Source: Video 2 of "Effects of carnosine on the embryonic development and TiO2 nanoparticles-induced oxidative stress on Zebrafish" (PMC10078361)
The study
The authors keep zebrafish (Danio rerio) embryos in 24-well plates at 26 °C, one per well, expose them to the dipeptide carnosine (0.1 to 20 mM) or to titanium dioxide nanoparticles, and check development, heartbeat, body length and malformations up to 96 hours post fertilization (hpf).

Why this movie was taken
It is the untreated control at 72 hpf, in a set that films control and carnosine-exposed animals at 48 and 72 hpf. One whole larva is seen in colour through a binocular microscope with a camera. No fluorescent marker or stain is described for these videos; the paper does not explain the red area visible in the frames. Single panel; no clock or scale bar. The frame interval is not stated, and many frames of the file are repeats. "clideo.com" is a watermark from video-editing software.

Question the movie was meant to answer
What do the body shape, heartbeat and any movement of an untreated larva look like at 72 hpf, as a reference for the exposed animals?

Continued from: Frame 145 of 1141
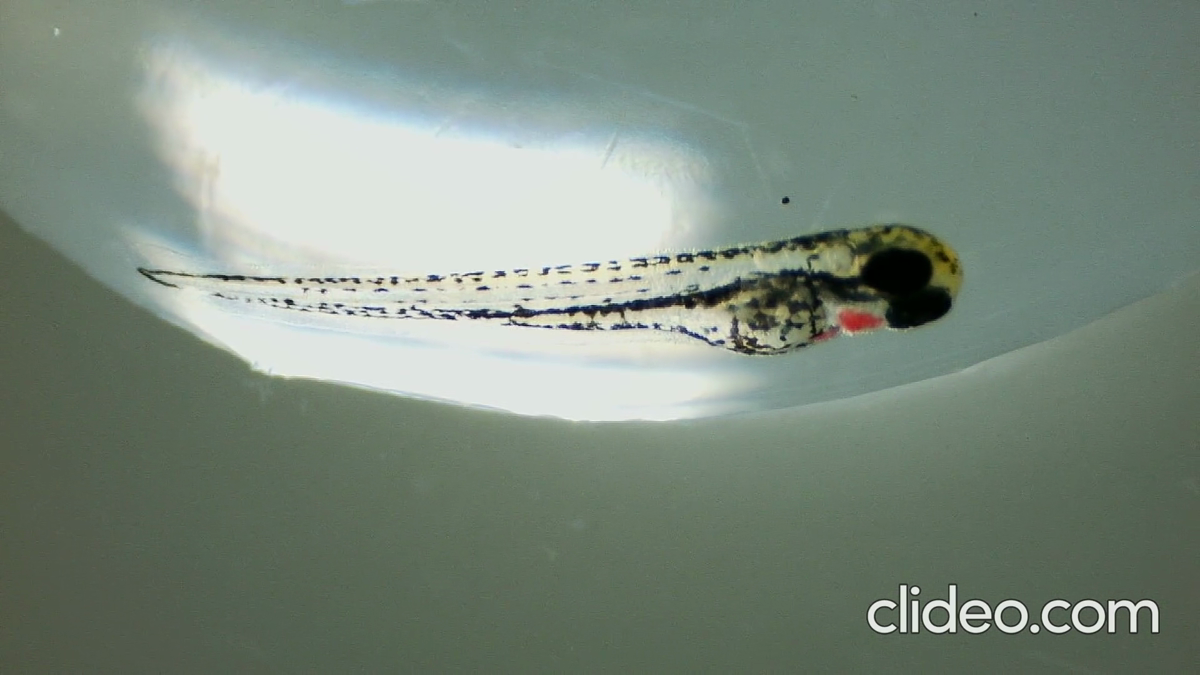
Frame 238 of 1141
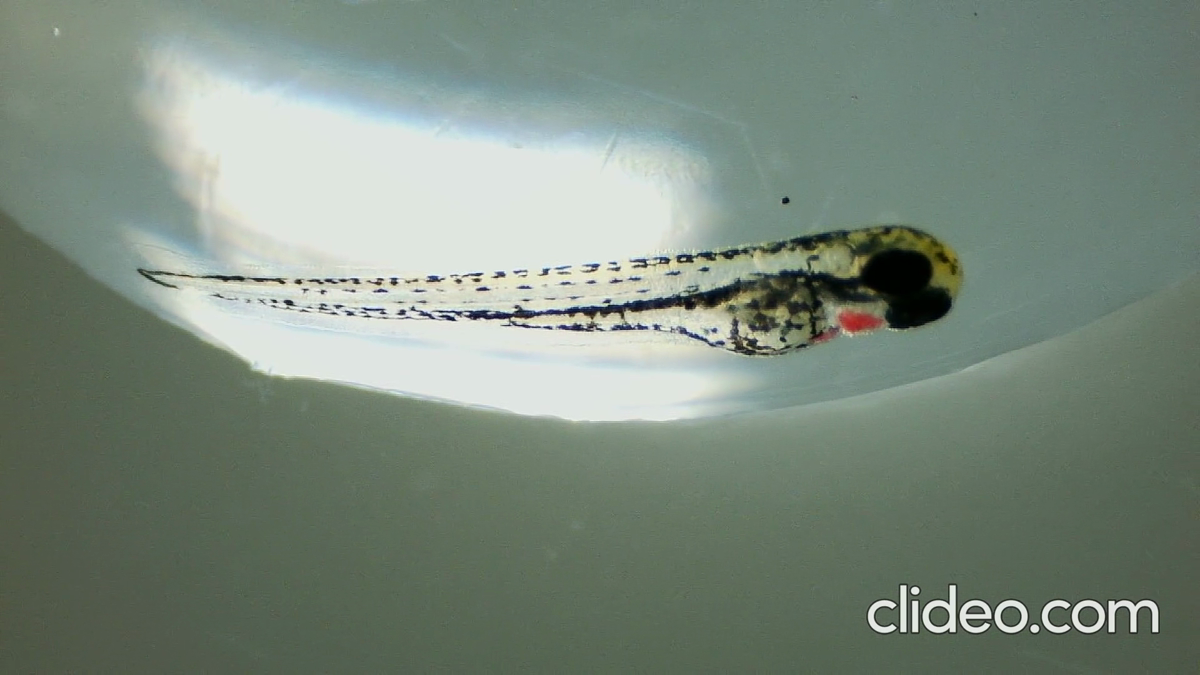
The heart keeps its even rhythm, with about eleven more beats roughly eight frames apart. The beat is clear now that the shaking has stopped: a dark edge at the front of the yolk appears for a moment, vanishes and returns at the same spacing. A quick jerk and slower return, repeated in the pale tissue behind the blood-coloured patch, fits a small chamber contracting and refilling, probably the atrium.

The patch in front of it holds its outline through these cycles. It may be a ventricle that hardly contracts, or blood lying outside the beating chamber; the view does not separate these.

The larva makes no swimming bout, its eyes keep the same overlap, and the melanophores keep their spread outlines. A normal-looking body does not prove good circulation, because zebrafish this young can survive several days without any (PMC7554775).

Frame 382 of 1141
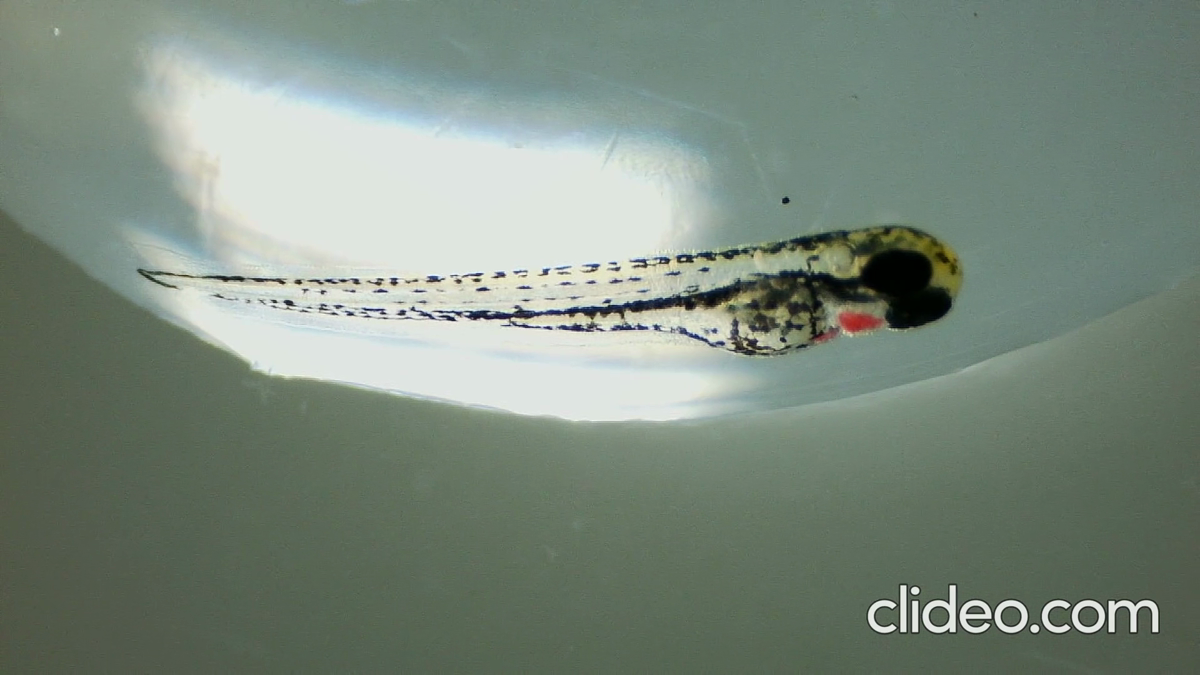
The heart beats about 18 times in this stretch with no pause or change of spacing, always in the pale tissue between the yolk and the blood-coloured patch. The patch stays compact and does not pulse, and the clear tissue around it neither widens nor takes on colour. If the patch is blood, it is held in a bounded space without spreading, and no pericardial swelling is developing; whether that space is the ventricle or a pool beside the beating chamber is open.

The contrast with another larva of the same study is informative. In the animal filmed at this age in 0.1 mM carnosine, the blood-tinted part of the heart is much paler and itself pulses strongly, as expected for blood moving through a chamber.

The larva rests without a swimming bout, with no bend along the trunk muscle and the eyes overlapping as before.

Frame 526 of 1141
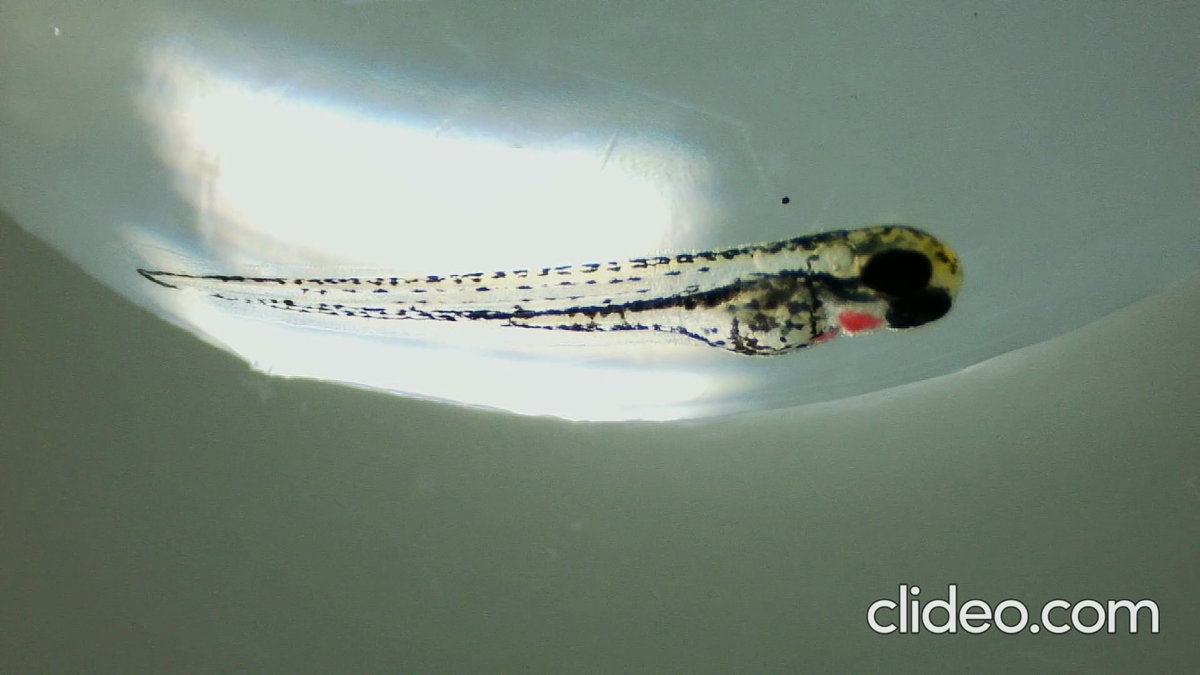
The heart continues its regular beat, about 18 times in this stretch. The moving tissue lies between the yolk and the blood-coloured patch, so something at the inflow end of the heart is contracting. The inflow streak just below it barely moves, and it does not brighten and fade with the beat. An abrupt weakening of the streak in this interval coincides with a refresh of the compressed image and says nothing about blood. The streak's persistence shows only that the colour remains there, probably blood in the inflow vessel, not that it is flowing.

The patch again neither narrows nor fills with the beat. A working ventricle should do both, so either it hardly contracts or the patch is not the pumping part.

The larva rests with no swimming bout, and no bend passes along the trunk muscle.

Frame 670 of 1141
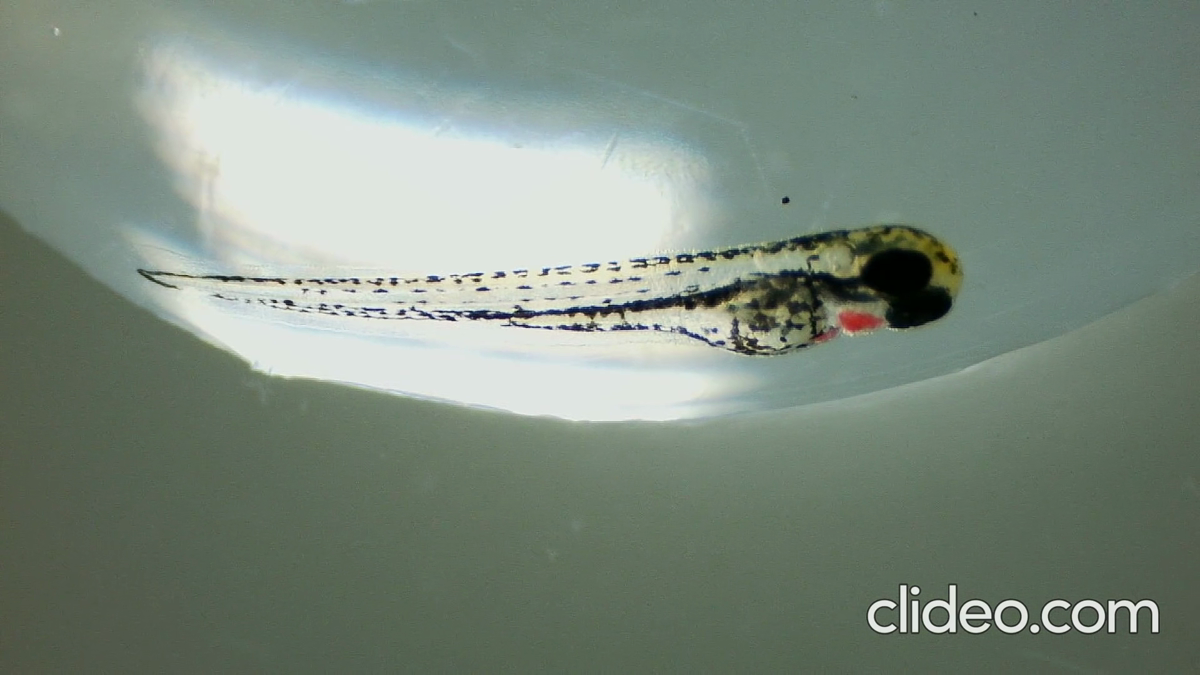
The heart beats on at the same spacing, about 18 times, while the larva rests with no bend in the trunk muscle and the melanophores and yolk look the same.

Where the colour sits, and that it stays still, bears on its source. A heart-muscle reporter should move with the contracting wall, yet the beating tissue is pale and the coloured patch does not pulse, which argues against a reporter. Blood that is held in place fits better. No similar colour is evident in the trunk, although the aorta and cardinal vein should carry the same blood; the vessels may be too thin to absorb much light and partly hidden by melanophores, or little blood may be circulating. The streak along the yolk lies where venous blood enters, which also favours blood.

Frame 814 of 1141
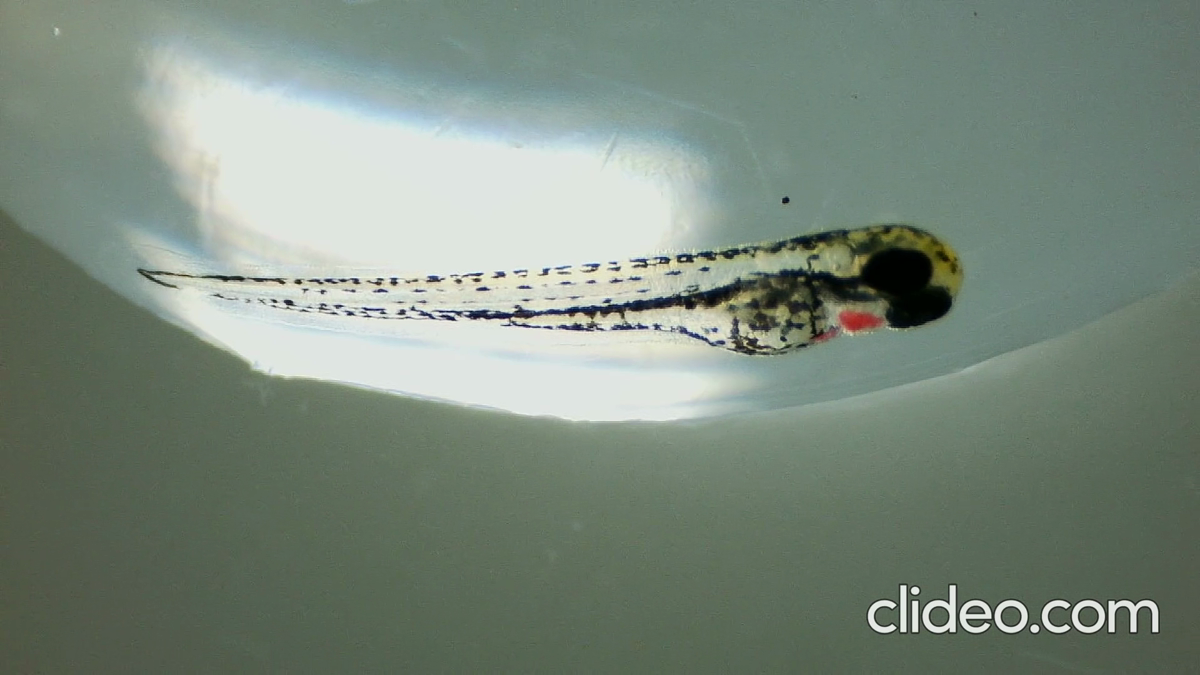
The heart beats about 18 more times at an unchanged spacing, in the same pale tissue next to the yolk. The larva keeps resting, with no bend along the trunk muscle and the melanophores still spread.

The blood-coloured patch neither drains nor swells, beat by beat or over the whole stretch, and the clear tissue around it stays uncoloured. The inflow streak is paler than the patch. If the colour is haemoglobin, the contrast probably reflects depth, since a thin layer of venous blood over the yolk absorbs less light than a deep pool. The patch lies in front of the beating tissue, where the ventricle should be. Blood standing in a ventricle that barely contracts would explain its depth of colour and its stillness; blood collected beside the heart is the main alternative.

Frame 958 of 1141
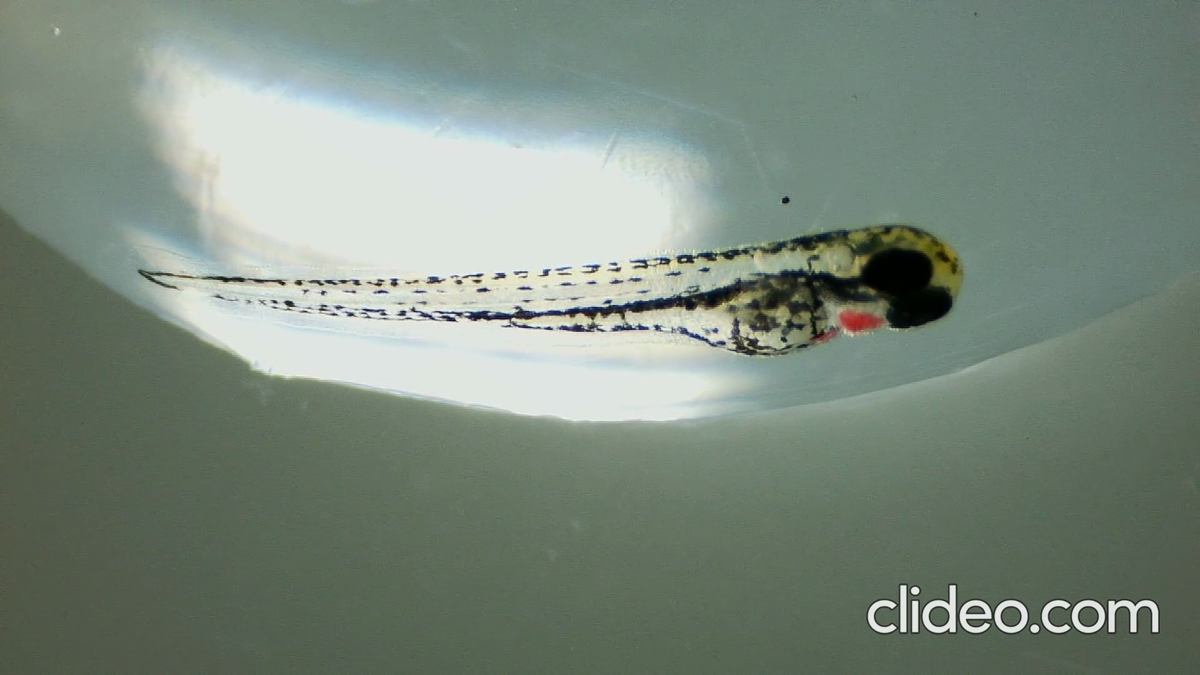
The heart keeps its rhythm, with about 18 beats in this stretch and no irregular interval. The beat stays confined to the tissue between yolk and blood-coloured patch. Small changes in the patch's edge and in the width of the streak do not follow that rhythm, so they are loss of sharpness or compression, not a ventricle at different points of filling. The lack of lasting swelling argues against growing accumulation of blood, but not against blood already standing there.

The larva makes no swimming stroke. About halfway through, trunk, yolk and head step together headward and toward the belly side by less than a tenth of one percent of body length and stay there. A single rigid step without a bend fits a nudge or a slip on the well bottom better than a swimming movement. The melanophores remain spread, and this animal documents rest far better than swimming.

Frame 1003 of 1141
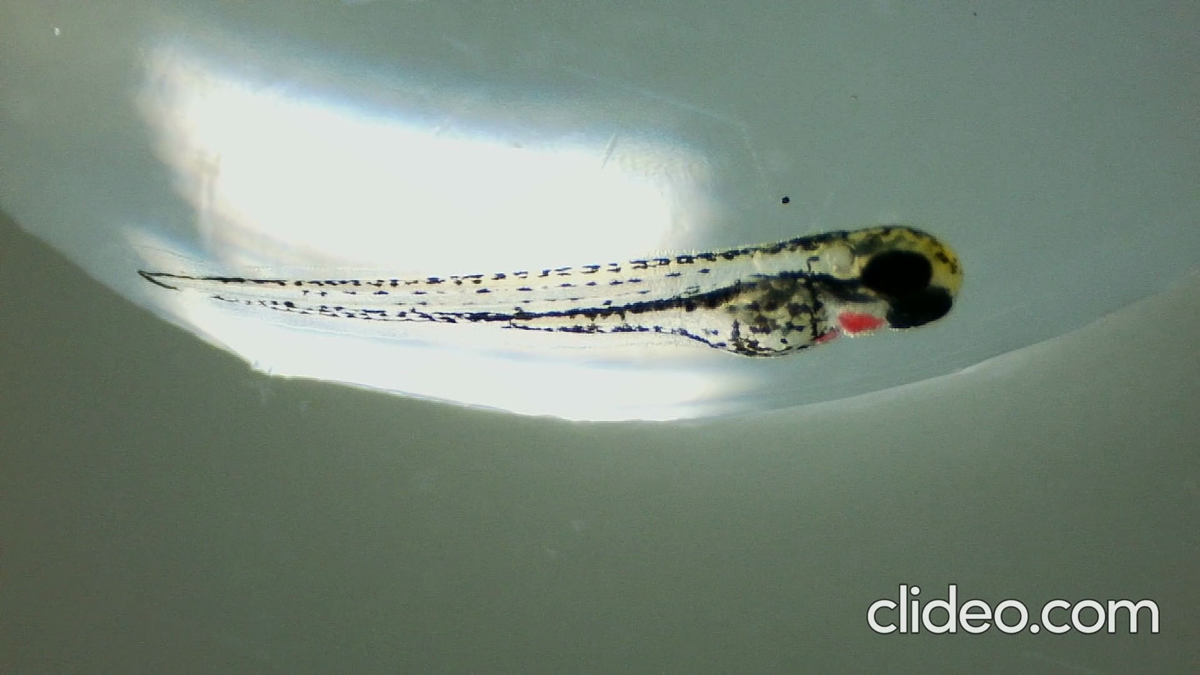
The larva settles slightly while its heart beats on. Tail, trunk and yolk sink slowly toward the belly side by about a tenth of one percent of body length, with the trunk leading the yolk, and the head follows less; the speck in the water stays put. This slow, one-way drift is unlike the quick back-and-forth of shaking. It fits a limp body settling or tilting a little on the well bottom, and no bend or stroke is seen. The melanophores stay spread.

The heart beats five or six times at its usual spacing. The narrow pale zone that separates the blood-coloured patch from the inflow streak is at the edge of the beating tissue, so it probably includes part of the working chamber, most likely the atrium. The patch in front of it stays compact and does not pulse.

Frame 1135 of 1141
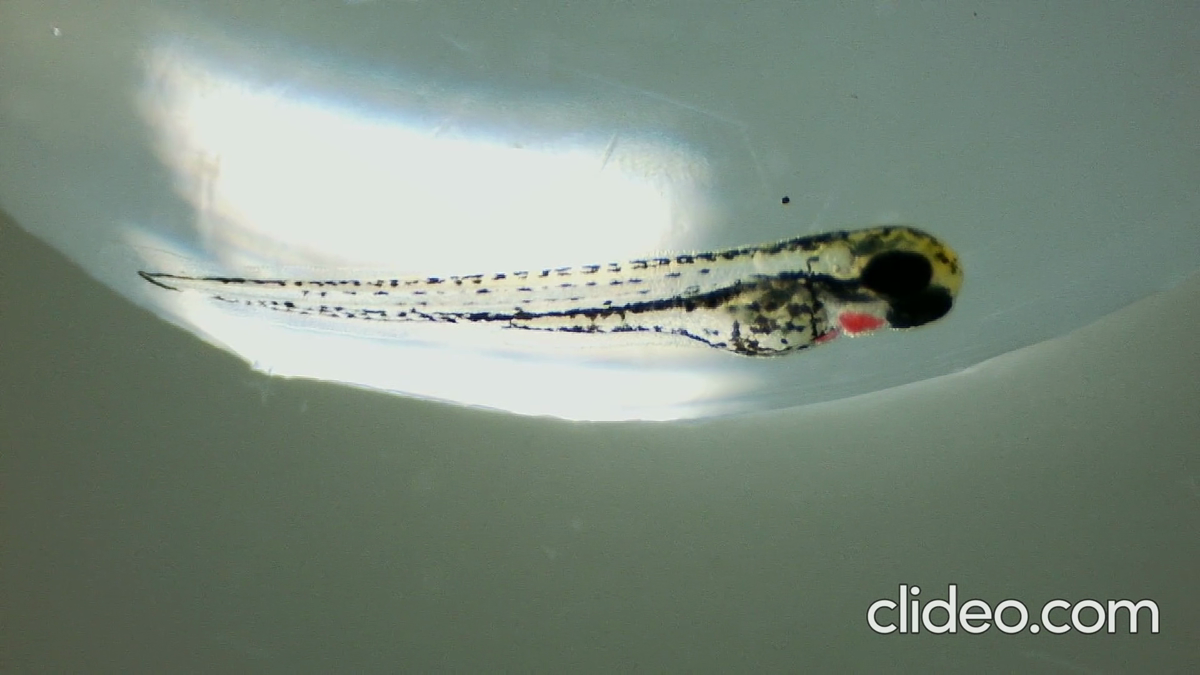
The heart beats about 16 more times at the same even spacing, in the tissue between yolk and blood-coloured patch. The patch stays compact and takes no part in the rhythm, and the colour's source is still most likely blood that is held there rather than pumped.

The larva makes no swimming stroke. Tail and yolk end this stretch only a hair further toward the belly side, so the slow settling has largely ended. The melanophores of the dorsal and lateral rows look softer at the last moment but keep their spacing and form no compact spots, so blur from renewed slight shaking explains this better than pigment moving inside the cells.

As a control, this animal documents a straight axis, remaining yolk, orderly pigment, no obvious pericardial swelling, and a steady heart rhythm. Its stillness, normal between bouts, cannot show how well it swims.

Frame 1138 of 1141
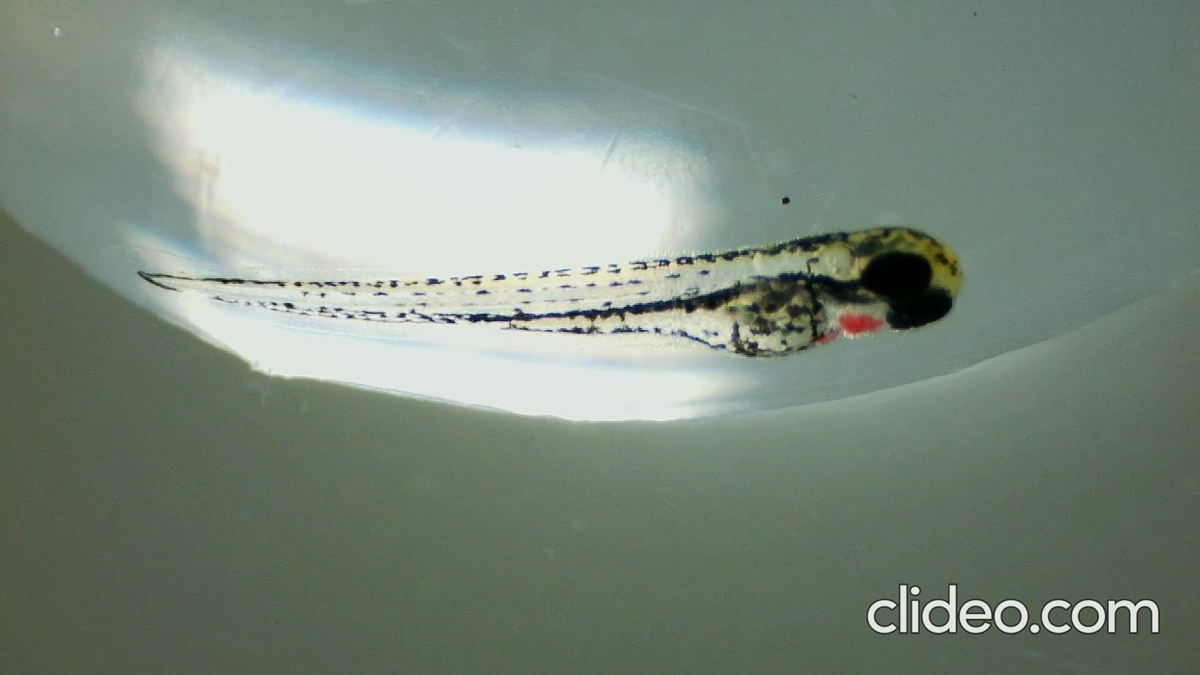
The heart has just beaten at the start of this step, and the tissue between yolk and blood-coloured patch settles back. The patch keeps its place and outline relative to the eye and yolk.

The larva makes no stroke, but the shaking is stronger than in the calm middle of the recording. Tail, trunk, yolk and head move together toward the belly side by about a tenth of one percent of body length, and the image blurs as they do. No bend runs along the trunk and the melanophore rows keep their spacing, so the body is probably being moved passively by a disturbance of the dish or water.

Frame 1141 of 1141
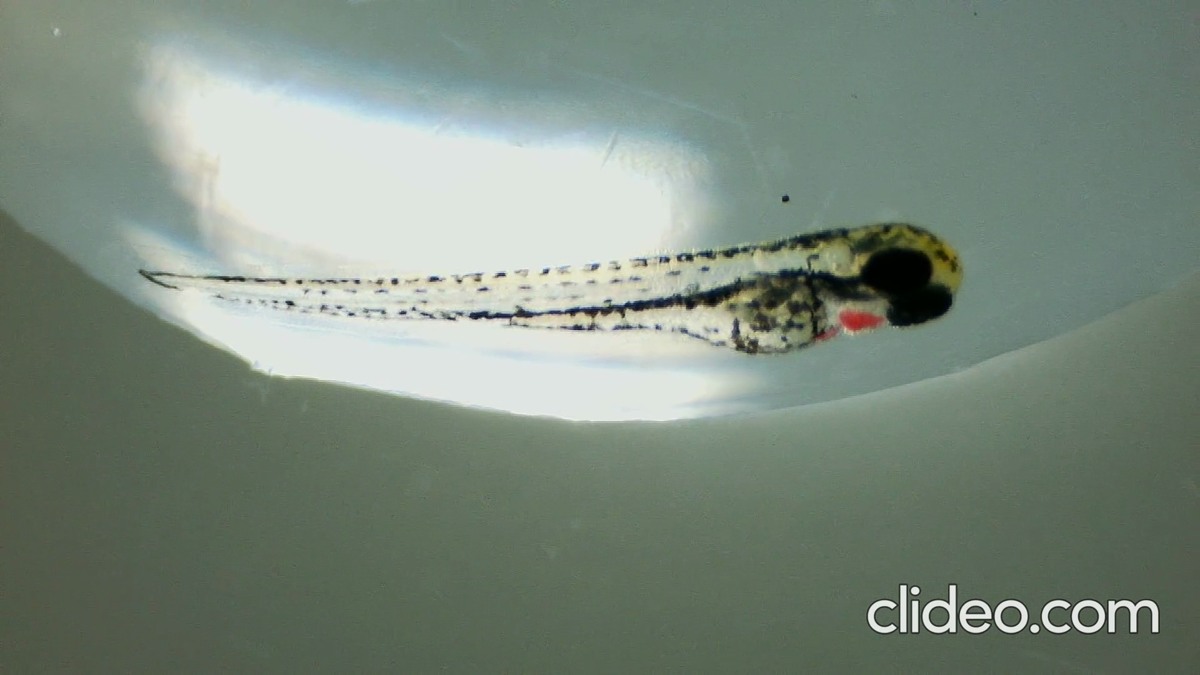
The larva ends the recording without a swimming stroke but with its largest displacement. The head swings toward the back by roughly three to four tenths of one percent of body length and the tail by less, in a blurred image. The speck in the water and the reflection from the water shift the same way, so the water itself was disturbed, and passive rocking is the best explanation. The head moved further than the speck, however, so the very start of a body movement is not excluded. The trunk shows no clear bend, and the melanophores keep their spacing.

Too little of a heart cycle fits in this step, and the blur is too strong, to follow another beat. The blood-coloured patch stays filled, and the narrower pale gap behind it may be an effect of blur.

